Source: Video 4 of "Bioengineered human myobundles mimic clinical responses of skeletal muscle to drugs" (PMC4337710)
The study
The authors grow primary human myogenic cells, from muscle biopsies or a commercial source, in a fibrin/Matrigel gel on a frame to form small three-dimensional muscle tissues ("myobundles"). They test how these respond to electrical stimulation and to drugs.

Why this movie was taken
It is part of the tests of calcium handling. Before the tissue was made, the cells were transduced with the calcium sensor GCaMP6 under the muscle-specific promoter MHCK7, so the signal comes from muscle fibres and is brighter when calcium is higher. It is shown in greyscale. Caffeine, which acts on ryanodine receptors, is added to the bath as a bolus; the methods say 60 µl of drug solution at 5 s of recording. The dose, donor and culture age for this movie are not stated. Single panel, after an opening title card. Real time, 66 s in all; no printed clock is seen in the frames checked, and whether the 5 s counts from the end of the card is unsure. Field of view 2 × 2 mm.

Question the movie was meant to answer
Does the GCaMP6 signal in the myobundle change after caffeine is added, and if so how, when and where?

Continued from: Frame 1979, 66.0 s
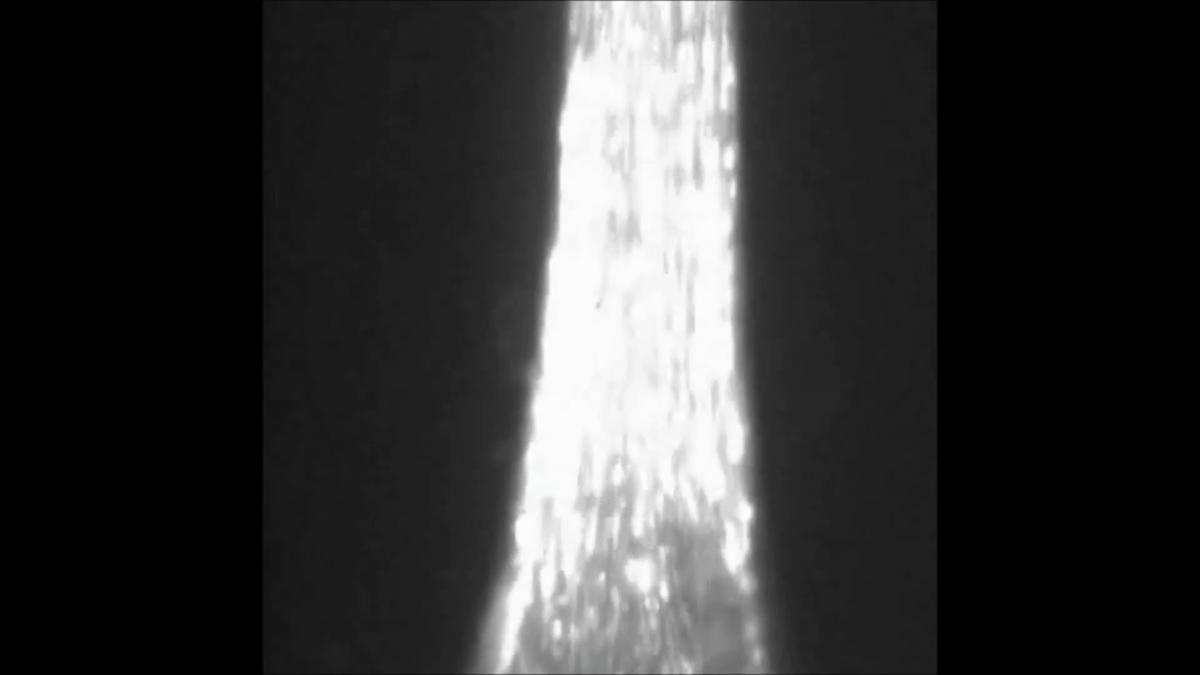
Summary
The myobundle is an engineered human muscle of aligned, fused cells. Its sarcoplasmic reticulum stores calcium, ryanodine receptors release it and SERCA pumps it back. Caffeine opens these receptors without needing an action potential, and GCaMP6 reports the resulting cytosolic calcium.

After the title card, the muscle rests with steady signal from 2.4 s. At about 4.0 s it sways sideways by a few micrometres without a calcium rise, probably as the bolus enters. Two cells in the flare begin to brighten at about 4.7–5.1 s, just before the caption "100 mM Caffeine Added" at 5.5 s, and cells along one edge follow from 5.8 s. Responders span the bundle's width by 20.7 s, and lengthwise streaks join by 29.1 s. A column nearly 1.5 mm long lights up between about 32.3 and 33.2 s. Central cells fill in from about 42 s, and by 63.1–66.0 s the mid-bundle is nearly continuous and saturated. The flare levels off from about 31 s to the mid-40s, then climbs to nearly twice its rest. No part shows clear recovery. Release, perhaps with calcium entry, probably outpaces clearance. The outline shows no gross shortening.

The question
Yes: GCaMP6 signal rises markedly after caffeine. The movie answers clearly that it changes, and when and where in broad terms; it answers only partly how. The frames from 2.4 to about 4.5 s give a short, stable baseline. The first responders start at about 5 s, are more numerous at 12.4 s, extend across the width by 20.7 s, and dominate the narrow and middle regions by 46.2 and 66.0 s. By the end the displayed signal is about 2.4 times rest at the narrow end and 1.9 times in the flare, with the mid-bundle at the display ceiling. The rise is patchy and progressive, and still continuing.

Saturation hides peak size and early decline. Without vehicle, ryanodine receptor block or calcium-free bath, the movie cannot separate store release from calcium entry or bolus stress. In the same paper's acetylcholine movie, most of the bundle saturates within about 3 s of the caption and then declines, so delivery to the tissue surface can be quick. Slow entry of caffeine into the tissue or slow release inside cells could explain the contrast here, but the tissues and display settings may differ. The exact addition time and final bath concentration remain uncertain.

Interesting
1. Compact cells respond before most long fibres. They may be myocytes with more sensitive release, or visible segments of superficial myotubes. Confidence: order moderate, cause low. Test: nuclear and membrane labels with confocal imaging, and rapid uniform perfusion with a tracer dye.

2. A column nearly 1.5 mm long fills within about 1 s, starting partway along, in a tissue that otherwise takes tens of seconds. Regenerative release along one myotube, electrical activity or uneven exposure could explain it. Confidence: event high, direction of spread low, cause low. Test: faster uncompressed imaging, with tetrodotoxin to block action potentials.

3. The flare looks dim at 66.0 s but started dim, and its rise relative to rest is not clearly weaker than the centre's; its pause from about 31 s is the firmer difference. Muscle cells there may be fewer or deeper, or express less sensor. Confidence: pause moderate, cause low. Test: a constitutive reference fluorophore, staining for myosin heavy chain and RyR1, and ionomycin to reveal the maximum sensor signal.

4. Calcium climbs for about a minute, yet the outline shows no gross shortening. Store-operated entry could sustain it, and the frame may hold the muscle isometric, allowing a contracture to develop unseen. Confidence: sustained tissue rise high, mechanism low. Test: calcium-free bath or an Orai blocker, a store-targeted sensor, simultaneous force recording and caffeine washout, at lower exposure to avoid saturation.

